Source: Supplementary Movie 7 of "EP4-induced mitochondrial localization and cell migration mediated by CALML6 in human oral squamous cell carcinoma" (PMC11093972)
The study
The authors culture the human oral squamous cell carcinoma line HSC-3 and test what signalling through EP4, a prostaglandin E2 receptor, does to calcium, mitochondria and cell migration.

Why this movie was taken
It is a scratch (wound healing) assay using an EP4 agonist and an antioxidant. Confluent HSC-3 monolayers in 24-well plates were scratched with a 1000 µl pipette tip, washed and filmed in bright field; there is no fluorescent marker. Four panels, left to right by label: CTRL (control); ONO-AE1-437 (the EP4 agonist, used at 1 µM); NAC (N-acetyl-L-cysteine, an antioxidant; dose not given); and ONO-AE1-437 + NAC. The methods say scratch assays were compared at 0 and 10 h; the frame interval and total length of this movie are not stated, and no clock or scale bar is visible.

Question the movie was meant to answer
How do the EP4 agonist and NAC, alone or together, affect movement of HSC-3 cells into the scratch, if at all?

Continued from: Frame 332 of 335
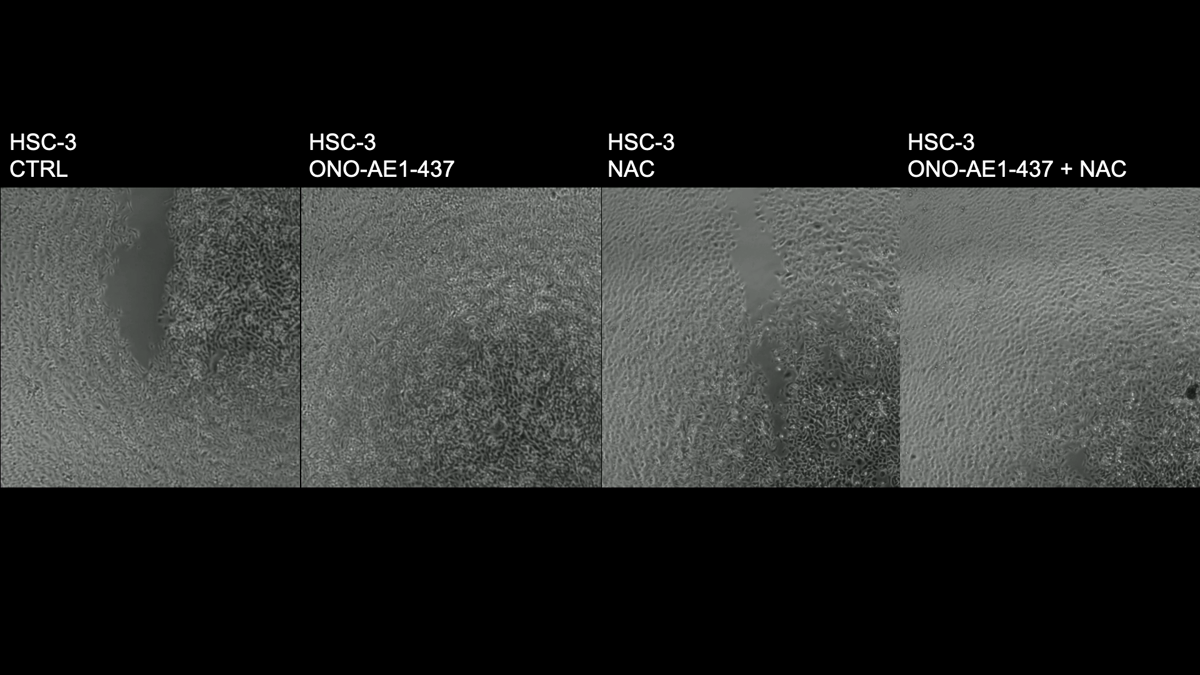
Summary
HSC-3 carcinoma cells close a scratch as cohesive sheets: edge cells gain free space on one side and probably crawl on actin-driven protrusions, while followers rearrange and fill in behind. Actin, junctions and EP4 signalling are not visible here. Times can only be given as frames, because the interval is unknown and the movie holds each of 22 recorded images for about 15 frames.

By frame 16, bright, rounded cells in both NAC cultures had mostly flattened. Edges began moving around frame 31, and through frame 92 all four wounds narrowed by similar amounts, about a fifth to a quarter. The agonist sheets then pulled ahead: by frame 153 their gap was half its starting area, against about two thirds in the others. They met across most of the wound by frame 244 and had closed it by frame 259. The combined culture kept roughly to the pace of control and NAC alone until frame 183, sped up from about frame 198, and left only a small pocket by frame 319. Control fronts joined along one stretch, and NAC-alone fronts bridged the middle, but both remained partly open at frame 332.

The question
The movie answers partly. The EP4 agonist speeds closure: its gap, about equal to control's at the start, is closed at frame 259, when control still has over a third of its gap and the NAC cultures about a quarter to a third. Another movie of the same paper shows the same contrast in separate HSC-3 wells: the agonist wound nearly closes while more than half of the control wound stays open. NAC delays the agonist's effect without abolishing it, since the combined culture is open at 259 but nearly closed at 332, ahead of control. NAC alone does not slow closure: it ends with about 7% of its gap open, against about 14% in control. An oxidant step downstream of EP4 fits but is not shown, and for NAC there is one field per condition. Proliferation is an unlikely cause of the agonist's lead, as EP4 agonists are reported not to change oral cancer cell proliferation over 10 to 24 h [PMC12859506].

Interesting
The combined culture speeds up midway. Its closure rate more than doubles after frame 183, while control and NAC alone speed up only about one and a half times, and about three quarters of its gap is gone by frame 259. NAC may be used up, or EP4 may also act independently of oxidants. The speed-up is fairly certain; its cause is a guess. Replenish NAC during filming and track an oxidant sensor alongside front speed.

Control closure is uneven. One end zips shut while the wide stretch barely narrows, and at one notch a couple of edge cells fall back by about a cell width by frame 259. Edge cells there may be pulled back by contractile neighbours, or grip scratched plastic poorly. The unevenness is clear; the mechanism is unknown. Use barrier inserts instead of scratching, traction microscopy and mild myosin inhibition.

Both NAC cultures begin with many bright, rounded cells that flatten by frame 16. NAC may briefly weaken adhesion through its acidity or thiol chemistry. Confidence is low, because focus and lighting changed too. Compare pH-neutralised NAC with vehicle in replicate wells, and stain focal adhesions early.

